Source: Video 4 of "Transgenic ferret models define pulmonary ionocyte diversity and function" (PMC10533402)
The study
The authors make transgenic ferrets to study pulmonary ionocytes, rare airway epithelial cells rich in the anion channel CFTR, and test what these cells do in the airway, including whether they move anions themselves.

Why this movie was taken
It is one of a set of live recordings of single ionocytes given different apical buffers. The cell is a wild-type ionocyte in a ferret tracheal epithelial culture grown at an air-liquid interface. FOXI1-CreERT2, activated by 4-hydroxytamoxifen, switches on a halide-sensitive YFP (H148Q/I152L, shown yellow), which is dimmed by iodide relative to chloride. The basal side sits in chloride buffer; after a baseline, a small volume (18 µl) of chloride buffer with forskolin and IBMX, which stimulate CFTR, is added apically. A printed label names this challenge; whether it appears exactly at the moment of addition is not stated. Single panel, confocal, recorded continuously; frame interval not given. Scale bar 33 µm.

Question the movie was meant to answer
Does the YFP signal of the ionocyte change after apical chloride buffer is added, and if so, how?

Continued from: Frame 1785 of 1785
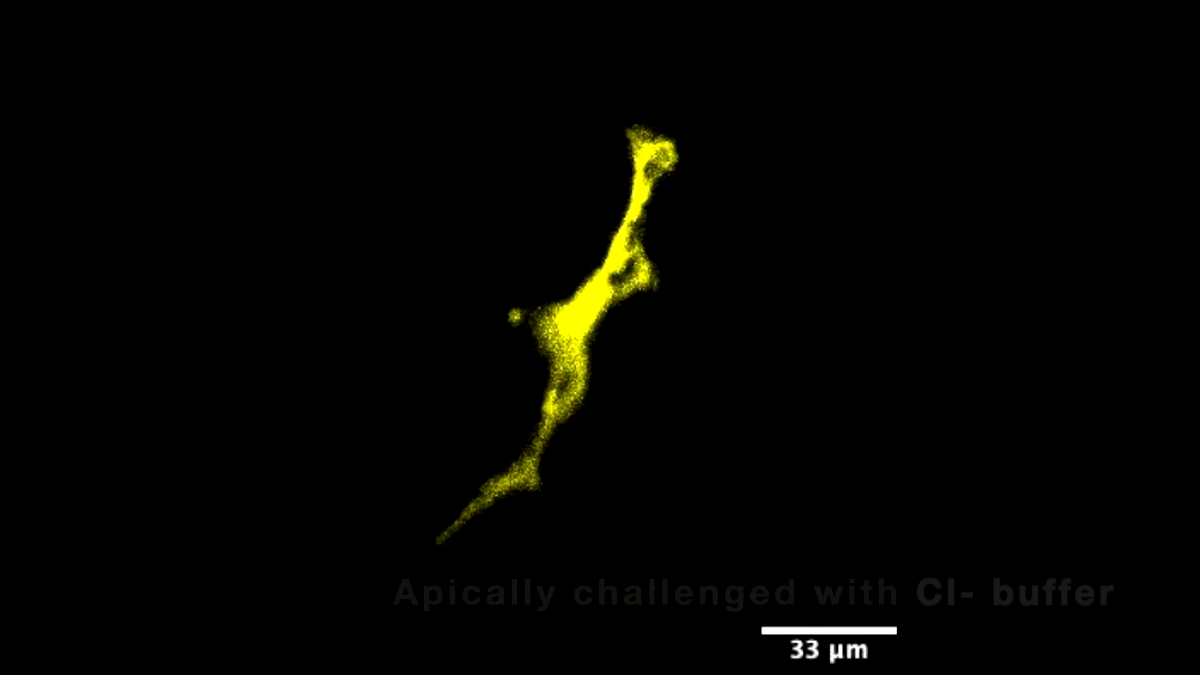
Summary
An ionocyte's cytosolic halide depends on entry and exit across its membranes. Forskolin and IBMX raise cAMP, which activates protein kinase A and should open apical CFTR; other work adds basolateral barttin chloride channels as a second conductive path (PMC10575720). YFP reports the net halide change, not channel opening. From frame 1 to 745 the summed YFP drifted down by only about 3%. Between frames 745 and 748 it dropped abruptly by about a tenth, unevenly, then regained about two thirds of that loss by frame 881. This step is the likely moment of fluid addition: both matched iodide recordings also step down before their challenge labels. The challenge label appeared near frame 865 and began fading near 1585. From about frame 1005 to 1597 the signal declined slowly, then nearly levelled off, ending about 13% below its level just before the step. The far process kept about nine tenths of its signal, the thin connection, fork and body flank dimmed, the neck became a narrow bright strand, and hollows opened in the side process and broad end. Focus or real remodelling could explain this. No clock is given.

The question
The ionocyte's YFP changes only modestly after apical chloride: a brief, partly reversed step, then a slow uneven decline, without strong cell-wide quenching. From frame 881 to 1781 the sum falls about 10%, with the fork and flank down about 20%, the thin connection about 40% and the far process about 11%, while the neck rises about 16%. A uniform halide rise should not produce that pattern. The matched wild-type ionocyte given iodide falls to about 22% of baseline in every part of the cell, whereas the CFTR-knockout ionocyte given iodide recovers from its step and stays near baseline. Chloride, fluid and stimulation therefore do not reproduce the iodide response. A small chloride gain is not excluded, because the core is saturated (also in the knockout cell) and the optical section changes. The addition time is inferred, not stated. Whether CFTR opened here cannot be decided, because balanced chloride fluxes would leave YFP steady.

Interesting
1. The ionocyte develops dark hollows in its side process and broad end. They begin just after the abrupt step and deepen over the rest of the movie. They could be vacuoles, gaps around unlabelled neighbours, or a different optical section. Confidence is high that they appear, low on cause. Z-stacks with membrane and endosome dyes would distinguish these.

2. The neck narrows, by up to about a third beside the side process, and brightens while the body flank dims. This could reflect cAMP-driven water loss or cytoskeletal remodelling, but focal drift is at least as likely. Volumetric imaging with a halide-insensitive fluorophore, with and without forskolin/IBMX and a CFTR inhibitor, would test it.

3. The cell keeps a long process that widens before its thin tip, plus a small side knob, throughout. These could be lasting contacts through which it senses or supports neighbours. Their persistence is well supported; contact and function are guesses. Labelling neighbouring cells and junctions, then electron microscopy, would identify the partners; ablating a process would test function.

